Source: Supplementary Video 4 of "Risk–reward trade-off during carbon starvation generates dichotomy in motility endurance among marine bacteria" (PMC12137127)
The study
The authors grow marine bacterial isolates in carbon-rich marine broth, wash them into a medium without carbon, and use video microscopy and cell tracking to measure swimming over about 2 days.

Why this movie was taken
It is an example of tracked cells of one wild isolate, Vibrio anguillarum 12B09, about 24 h after the start of carbon starvation. Companion movies show this strain before starvation and another Vibrio species in both conditions. Single panel, phase contrast, ×20 objective, imaged mid-plane in a chamber 1 mm deep; no fluorescent marker. The grey, grainy look fits subtraction of the median image used before tracking. The overlaid coloured lines appear to be cell trajectories and the black numbers track identities; the paper gives no key, and the colours probably only tell tracks apart. Recorded at 25 frames per second, shown in real time, about 30 s; field 0.65 mm × 0.65 mm. Any drift is not removed from the video. No clock or scale bar is printed.

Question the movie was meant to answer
How do cells of this strain move, if at all, after about a day without carbon?

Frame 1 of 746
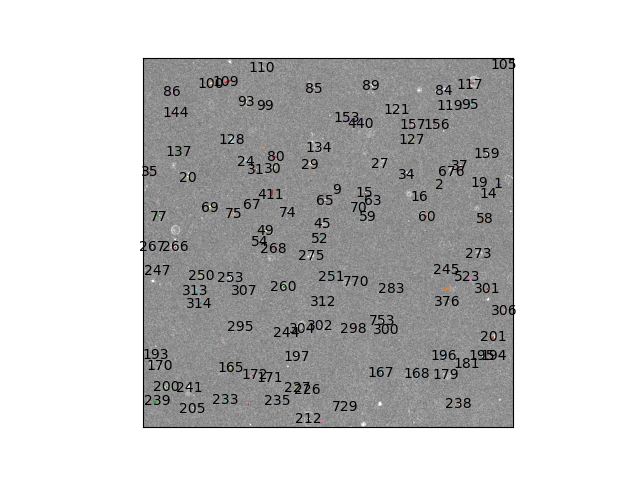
The system is a dilute suspension of *Vibrio anguillarum* 12B09, a marine bacterium about a day into carbon starvation. In this species each small, curved rod typically swims with a polar flagellum, whose rotary motor is driven in vibrios by sodium ions flowing into the cell. Respiration normally pumps that sodium back out, so swimming draws on the same energy that maintains the cell. Without external carbon, a cell must pay from internal reserves or recycled cell material, or stop swimming. The movie tests which of these the cells do.

About a hundred tracked objects lie scattered through the field, mostly singly, with no obvious large clusters, so the population is still dispersed in the liquid. Each cell is only a pixel or two long here, so flagella and cell shape cannot be read; pale rings are probably cells or particles out of focus. The focal plane is about half a millimetre from either wall, so attachment to a surface should not explain stillness.

The trajectories are only specks or short marks, but one frame cannot separate resting cells from tracks just beginning. Swimmers at tens of micrometres per second would soon draw long paths; passive cells should jiggle over a few micrometres, plus any drift they share.

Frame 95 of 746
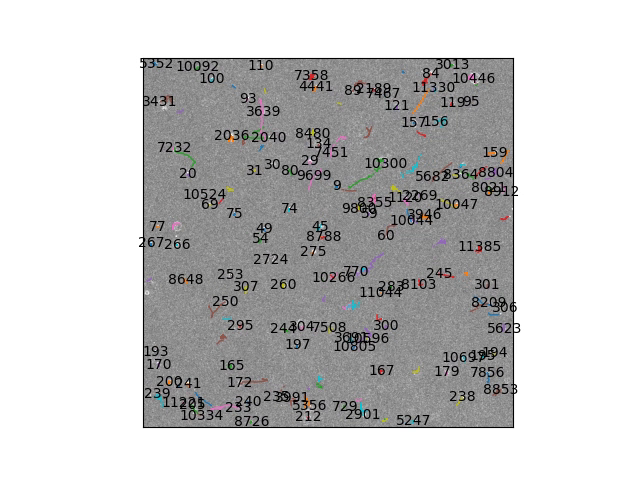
After about a day without carbon, part of this population is still swimming, so those cells still maintain a sodium gradient able to turn the motor, presumably paid for from reserves or recycled material. Over 3.8 s, scattered cells draw paths of roughly 30–80 µm in many directions, which neither Brownian motion nor a shared flow would do. Cell 770 swims about 65 µm out in 1.7 s, close to 40 µm/s, then doubles back by some 50 µm.

Many neighbours barely leave their starting points and share only several micrometres of drift. They could be cells with idle motors, dead cells or debris. This split suggests cells differ in how they spend a limited budget.

Several paths bend sharply or form V and Y shapes, consistent with the run-reverse-flick swimming known in *V. cholerae* (PMC8478464), though crossing tracks could mimic this. Long paths also vanish as new ones appear: the overlay keeps only about the last two seconds of a path, and swimmers probably cross the thin focal layer, so a lost track does not mean a stopped cell.

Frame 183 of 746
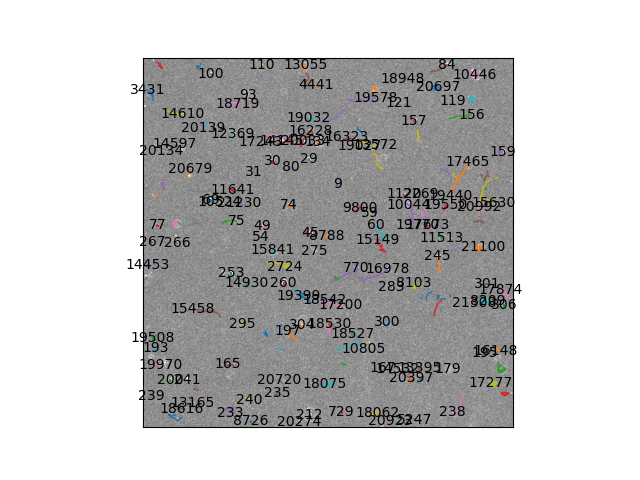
Swimming continues over these 3.5 s with no visible decline, and at least two starved cells that had been resting now start to move. Cell 75 holds within a few micrometres for the first 4.4 s of the movie, then swims off at up to about 40 µm/s; a second object is tracked about 15 µm away, so a track swap is possible. Cell 197 shows only drift and jitter for 7 s before it sets off, and its resting place is left empty, which fits a real start. A motor that restarts must still have a usable sodium gradient, so some of the still cells are idle, not spent.

Some swimmers probably reverse as well as run. Cell 770 travels roughly 55 µm one way, comes back, and ends within about 10 µm of its start. In single-polar-flagellum vibrios, such turns come from motor switching, controlled by the chemotaxis pathway, although the movie shows no gradient for it to sense. The branched path at cell 17465 is weaker evidence, because a second tracked cell, 19440, leaves from its other end.

Many long-followed cells, such as 9, 74 and 165, move only with the weak common drift.

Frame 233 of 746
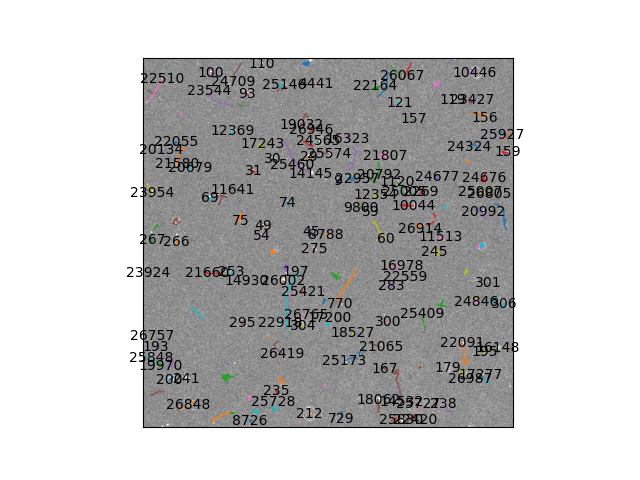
The cells still swimming after a day of starvation can sustain fast runs, so their motors are not merely twitching on the last of a sodium gradient. Over these 2 s, cell 197 travels about 100 µm along a nearly straight path, close to 50 µm/s, with no obvious slowing. At that speed, its flagellar motor must be turning rapidly. Cell 770 also remains active, turning again and then running roughly 70 µm in a new direction at about 35–40 µm/s.

Cell 197 had rested for about 7 s before this run, so it has gone from no propulsion to full speed within a fraction of a second. A tracker exchange with a passing swimmer is unlikely, because no object stays behind at its resting place. Cell 245 does the opposite: it finishes a run of about 30 µm and then stays put for the rest of the interval.

Cells such as 9, 74 and 275 only drift, so the mixed population persists.

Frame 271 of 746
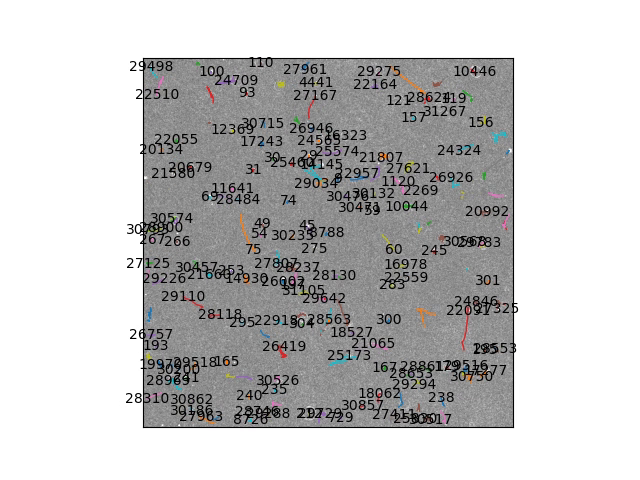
Single starved cells change how fast they travel within about a second, so "swimming" and "still" are not fixed classes. Cell 75, which had ended a rest of more than 4 s and then moved about only locally, now advances about 60 µm in 1.5 s (around 40 µm/s). Cell 60 does the opposite, advancing 15–20 µm in the first half second and then barely moving. Cell 197, the earlier fast runner, drops to roughly 15 µm/s and comes back about 20 µm, while 22091 covers some 50 µm and then also halts for about half a second.

An energy reserve is unlikely to run out in half a second. Motor switching, a brief motor pause or swimming along the viewing axis are more plausible causes of these quick slowdowns, though the tracker may also have swapped cells. In *V. cholerae*, too, single cells' swimming speed dips often (PMC8478464).

Cells 9, 74 and 275 still only drift.

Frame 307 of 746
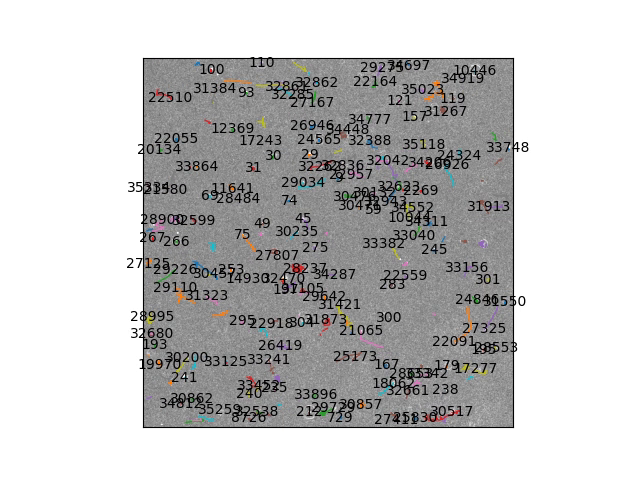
Run reversal is probably the main way these starved swimmers change course, since two of the faster ones now double back. Cell 75, which had run about 60 µm, lingers near its turning point, then returns roughly 30 µm close to its outgoing path. Cell 22091 comes back about 60 µm in 1.4 s (around 40 µm/s) after its long run. In vibrios with one polar flagellum, a motor that changes direction turns pushing into pulling, so the cell backs up without turning its body. These returns therefore suggest that both power and switching persist, at the price of less net spread.

Cell 26926 covers about 25 µm, then hardly moves for the last 0.7 s, a possible pause, although swimming along the viewing axis would look similar. Cell 60 stays almost still until shortly before its track ends, as 33382 appears nearby, so a restart and a track swap cannot be separated. Cells 9, 74 and 275 move only with the common drift.

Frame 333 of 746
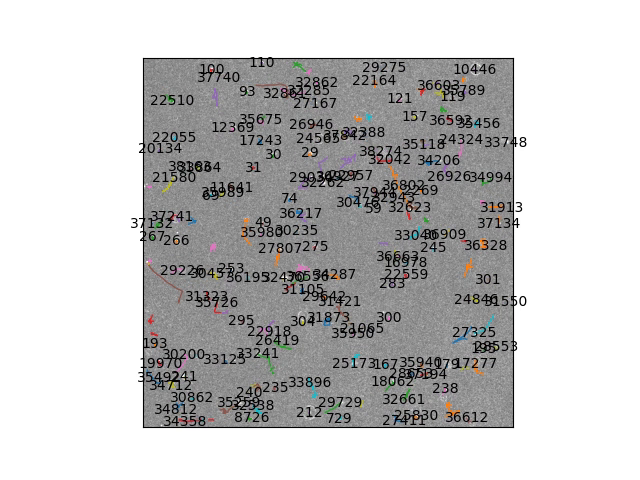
Some starved cells still release enough energy for very fast runs: over this one second, cell 29110 leaves its hooked path near the field edge and runs about 60 µm, averaging slightly over 60 µm/s, before its track ends at the border. It probably swam out of view rather than stopped. Cell 32623 covers about 40 µm, so fast swimming is not confined to one exceptional cell.

Cell 26926, the possible pauser, moves again in small steps, around 20 µm in all. Its near-standstill was therefore not a lasting shutdown, and a brief motor pause, a turn or swimming along the viewing axis remain possible. Cell 32262 leaves a bent path about 30 µm long, consistent with motor switching still redirecting swimmers.

Tracks 197, 22091 and 75 disappear, so their longer fates are unknown. Cells 74 and 275 still only drift, as do 30, 31 and 300; cell 9 is lost or hidden by labels. The mixture of movers and non-movers is unchanged.

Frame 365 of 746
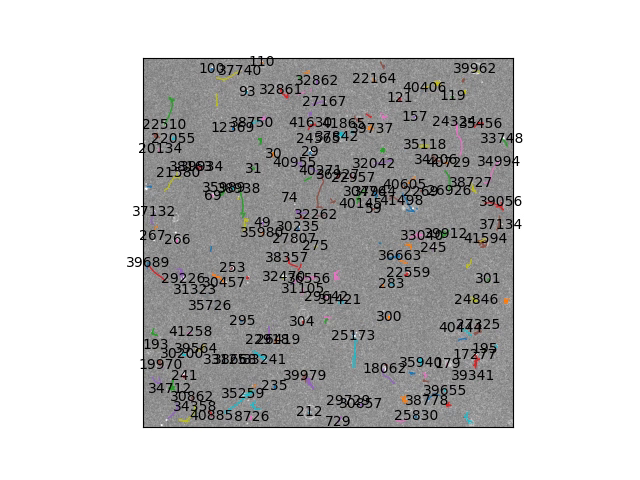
The starved population shows pace changes on the scale of seconds, while part of it has never started in nearly 15 s. Cell 25173 covers roughly 40 µm of its straight run in the first 0.8 s (about 50 µm/s), then slows to near 15 µm/s. Cell 22510 does the reverse, starting slowly before travelling 40 µm. Cell 32262 runs some 55 µm, while 26926 keeps advancing at only about 17–20 µm/s, so the earlier pauser is still active. Motor pauses, turns or tilted swimming could produce such changes without any change in energy supply.

Those explanations do not suit cells 74 and 275. Nearly 15 s in, both have moved only with the shared drift, about 26 µm in all, much longer than a typical turn, and a cell swimming along the viewing axis would soon leave focus. They are probably idle or dead cells, or debris; phase contrast cannot separate these. The rests of about 4 s and 7 s that cells 75 and 197 took before swimming warn that a long stillness need not be permanent.

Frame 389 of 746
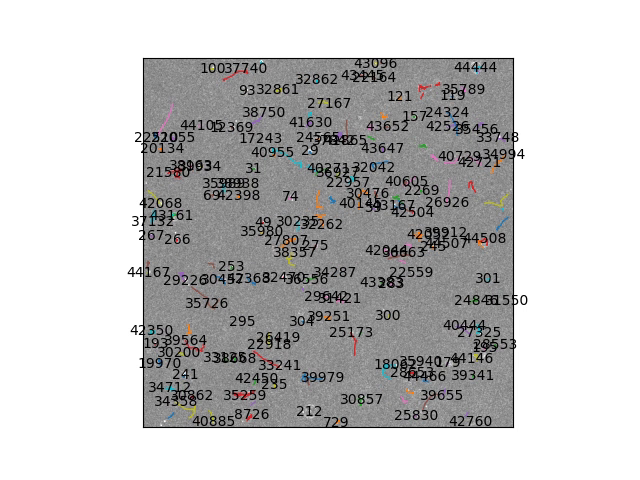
The starved swimmers keep switching between running and near-standstill. Cell 25173, which ran at about 50 µm/s before slowing, now shifts only about 5 µm in a second as its old trail shortens. Cell 22510 continues for roughly 25 µm, then stays almost still for the last 0.3 s. Because other cells run at the same moment, a sudden population-wide energy failure is unlikely. Brief motor pauses or reorientations are more plausible, though swimming along the viewing axis can look similar.

Cell 40955 covers about 40 µm at a fairly steady pace, and 33241 about 27 µm, while 26926 holds to its modest 20 µm/s or so. Cell 40955 ends where stationary object 30 was labelled, and label 30 disappears; a hidden label or track swap is likelier than object 30 starting to swim.

Compact tangles need caution: tracks 41594 and 44508 surround the same pale ring near the field edge, probably marking tracking jumps on an out-of-focus object. Cells 74, 275 and 300 still do not swim.

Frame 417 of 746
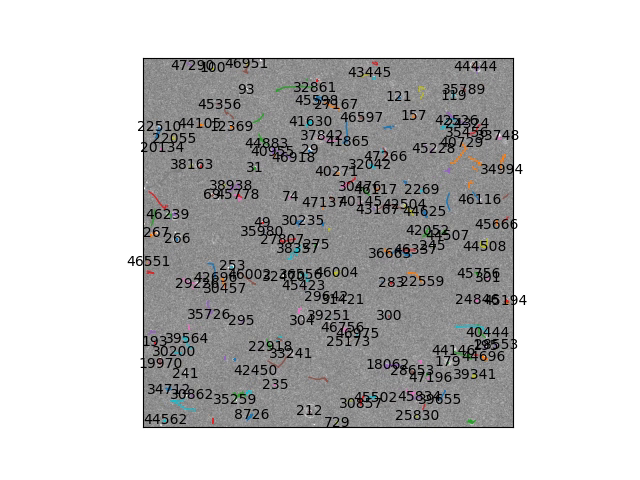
These starved cells can go from a local position to a full-speed run within a second, so their motors must have usable power available. The clearest case is cell 22559, which had held still apart from drift for about 7 s: it stays put for the start of this interval too, then swims some 25–30 µm along a curved path at about 30 µm/s. Nothing is left at its resting place, so this looks like a real start, not a tracker swap. Cell 32861, local for the previous two seconds, covers about 65 µm in 1.1 s (nearly 60 µm/s). Cell 40444 runs about 40 µm, slowing in the second half.

Cell 33241 turns by very roughly 75° and swims on for nearly 30 µm, and 40729 also bends sharply. In *V. cholerae*, turns of about 90° are flicks that follow a backward run (PMC8478464), but neither hook nor flagellum is visible here. Cell 22510 moves again after its near-standstill, by about 20 µm, fitting a short pause or turn.

Track 40955 now sits motionless where object 30 was, strengthening the case for a track swap. Track 44508 circles its pale ring, supporting the tracking-jump reading. Cells 74, 275 and 300 still only drift.

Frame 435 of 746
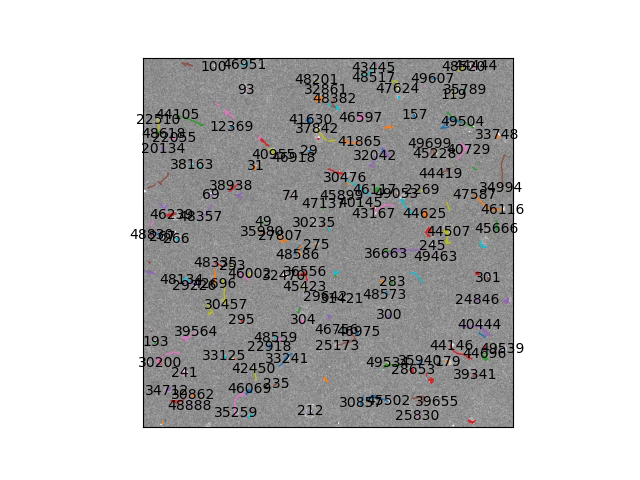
The starved swimmers keep mixing lulls with fast runs, so pace over one second says little about a cell's energy state. Cell 44105 had held still for about a second, then sets off and covers roughly 45 µm in 0.7 s, about 60 µm/s and briefly near 80. *V. cholerae*, also driven by sodium, averages 94 µm/s in buffer (PMC8478464), so this is within a vibrio motor's reach, though a tracking jump could inflate the peak. Cell 34994 swims some 35 µm at a fairly steady 40–45 µm/s. Cell 46116 runs about 40 µm, while 32861 brakes from its near-60 µm/s run, adding only about 20 µm and barely moving by the end.

Cell 40444 turns back after its run, returning about 20 µm, probably another motor reversal. Cell 25173, nearly still earlier, now covers about 20 µm and has been followed without a long break, so its standstill was not exhaustion. Cell 40729 turns again and comes to a stop.

Objects 74, 275 and 300 still move only with the drift.

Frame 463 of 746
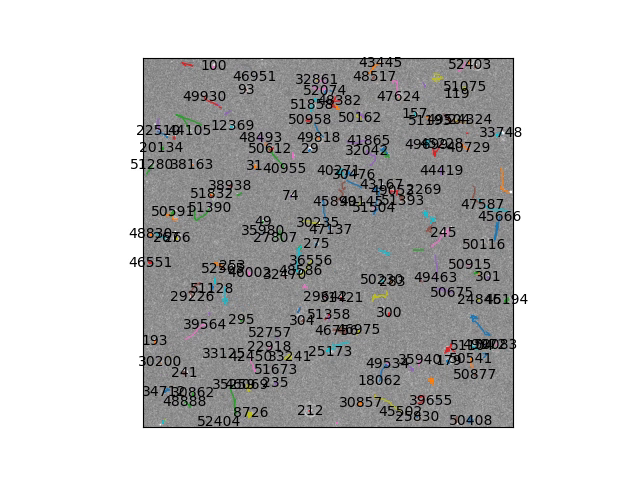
The starved cells still combine sustained runs, reversals and stops, and one long rest now ends in a run. Cell 245 had stayed put apart from drift for about 10 s; near 17.8 s it starts to swim, smoothly gathering distance along a curved path. No object remains where it rested, so a tracker swap is unlikely, and its motor must have kept, or quickly rebuilt, a usable sodium gradient through the rest.

Cell 35259 swims about 45 µm in 1.1 s at a fairly steady 40 µm/s, while 43167 waits briefly and then covers about 50 µm in a second. Cell 45666 moves some 20 µm, then doubles back and covers about 40 µm in under 0.8 s. Cell 44105 waits a quarter of a second, then heads off almost backward at around 40 µm/s. Motor switching therefore does not obviously rob these cells of speed.

Cell 36663 had just run in a straight line, but holds still for about 0.9 s before its label disappears. A cell swimming along the viewing axis should leave focus by then, so a paused motor is more likely. Track 40955 leaves object 30's place, but an object stays behind there under a new label, so 40955 has probably passed to a swimmer going by.

Objects 74, 275 and 300 move only with the drift.

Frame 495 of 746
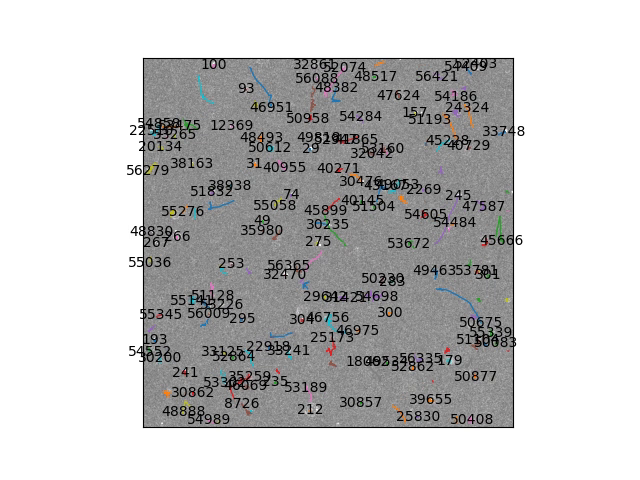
Alongside reversing swimmers, the starved population contains cells holding long runs without switching. Cell 245, freshly out of its ten-second rest, covers about 65 µm at around 50 µm/s, so a long rest did not leave it with a weak motor. Cell 50675 swims about 70 µm in 1.3 s (around 57 µm/s), easing off only toward the end, while its heading turns smoothly by very roughly 50°. With no wall nearby, random buffeting of the cell body or a slight asymmetry of the swimmer could cause such a curve without a motor reversal. Cell 46951 covers some 60–70 µm on a gently bent path. Cell 45666 instead reverses again, returning about 45 µm in 0.8 s beside its outgoing path before slowing sharply, so its motor probably switches without much loss of power.

Other recent swimmers are nearly idle. Cell 43167, lately above 50 µm/s, stays within about 10 µm throughout. Remaining trackable this long favours a pause over swimming along the viewing axis, although track swaps remain possible. Track 40955 shuffles back and forth over about 15 µm, and cell 35259 slows to about 25 µm/s. Objects 74, 275 and 300 move only with the drift.

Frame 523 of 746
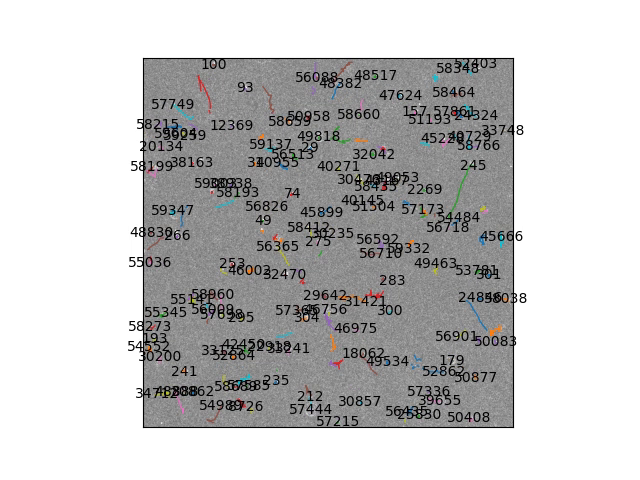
A starved cell can follow a rest of many seconds with sustained fast swimming. Cell 245, which set off less than three seconds earlier after about 10 s of rest, covers nearly 60 µm more on a smooth, gently curved path, still at about 50 µm/s. A motor that had lost its sodium gradient for good would not do this, so the rest was reversible idling, and an object that has been still for a long time is not necessarily a permanent non-mover.

Others have gone local. Cell 43167 has now stayed within roughly 10–15 µm for over 2 s, and 45666 lingers within about 10 µm after its fast reversals. Track 40955 stays put for most of this second, then shifts about 15 µm, but its identity is doubtful since it left object 30's place. Cell 56365 advances about 40 µm, then halts for the last 0.2 s. The label of cell 50675 is lost, so its fate cannot be followed.

Objects 74, 275 and 300 still do not swim.

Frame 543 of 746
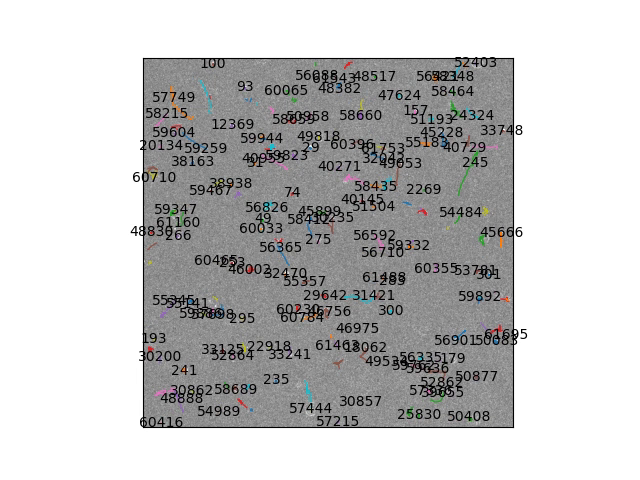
Reversals can hide vigorous swimming in these starved cells. Cell 245 continues for roughly 25 µm in the first 0.4 s, then backs up about 20 µm in the second half, ending close to where it began. A motor switching direction without much loss of power would explain this, though no flagellum is visible. Net displacement therefore underestimates what the motor is doing.

Cell 59259 covers about 45 µm, slowing toward the end, while 40729, which had stopped after its sharp bends, now swims at about 25 µm/s. Cell 33241, which had lingered for more than 3 s with only a slow creep, begins to move off again near the end of this interval, another rest that ends in swimming. Cell 56365, in contrast, extends its halt to about a second, and 45666 still stays local after its fast reversals. Label 43167 is lost, so its rest has no visible outcome.

Objects 74, 275 and 300 move only with the drift.

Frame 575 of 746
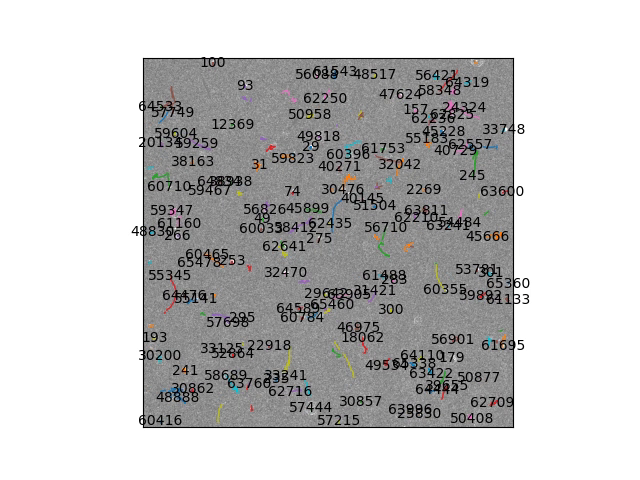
These starved swimmers can stop and then set off again, so a lull is often part of the swimming cycle and not the end of a cell's energy. Cell 56365 ends a halt of just over a second and moves off by about 20 µm before its label is lost. Cell 33241, now clear of its lull of more than 3 s, swims about 40 µm at roughly 33 µm/s. Cell 59259, which had slowed after its run, stays nearly still for about half a second, then heads roughly back the way it came, covering over 20 µm in 0.7 s. A motor that pauses around a reversal would fit, although swimming along the viewing axis or a track swap could mimic it.

Cell 56710 turns sharply and then runs about 35 µm at around 40 µm/s, leaving a hooked path; this resembles a flick, but no flagellum is visible. Cell 61463 covers nearly 60 µm in 0.8 s before its label is lost. Cell 245 now makes only about 13–17 µm/s, well below its earlier 50.

Label 40955 is also lost. Objects 74, 275 and 300 move only with the drift.

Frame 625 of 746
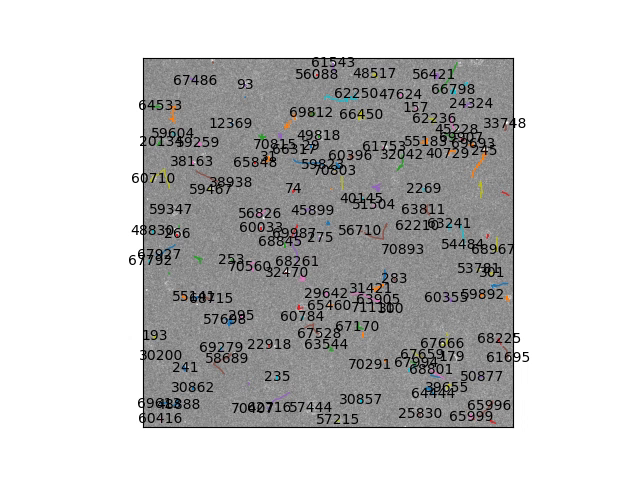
Starved cells vary how they spend their propulsion: some swim at a modest, even pace, others alternate fast bursts with rests. Cell 62250, after a short wait, covers about 50 µm on a nearly straight path, close to 30 µm/s. Cell 63905 runs some 45 µm in the first second, then holds still for the next, while cell 60355 finishes its run and rests for over a second. By staying trackable, these two favour paused motors over swimming along the viewing axis, though a track swap remains possible.

Cell 245, recently slow, lingers and then advances in two bursts of about 20 µm, each lasting half a second or so, with a brief lull between them; its slowdown was not exhaustion. Cell 56710 waits about 0.7 s, then swims on through another sharp turn, consistent with motor switching.

Cell 59259, which had just set off again, now rests for the whole interval. Labels 33241 and 45666 are lost. Objects 74, 275 and 300 have moved only with the shared drift, about 42 µm in 25 s.

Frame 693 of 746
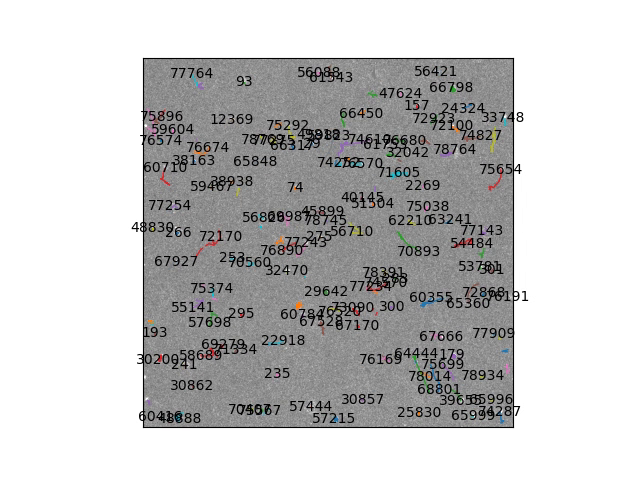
The starved cells are still cycling between rest and propulsion near the end of the movie, and one observed rest now has an outcome. Cell 60355, which had rested for nearly 2 s, leaves its place empty, swims about 45 µm in 1.5 s, then doubles back by some 20 µm. This supports a reversible motor pause over exhaustion, followed by an ordinary reversal.

Cell 70893 shows switching without obvious loss of power: it swims about 30–35 µm at roughly 25 µm/s, lingers briefly around its turn, then heads obliquely back for some 50 µm, reaching about 50 µm/s. Cell 56710 repeatedly reverses, ending only about 15 µm from where it began, so much of its swimming yields little net spread. Cell 72170 runs roughly 65 µm in 0.9 s before nearly stopping, while 75654 goes from near-stillness to a 35–40 µm curved run in about half a second.

Cell 40729, earlier swimming steadily, stays within about 15 µm until its label is lost. Labels 63905 and 59259 also go without a visible restart. Objects 74, 275 and 300 move only with the drift after nearly 28 s.

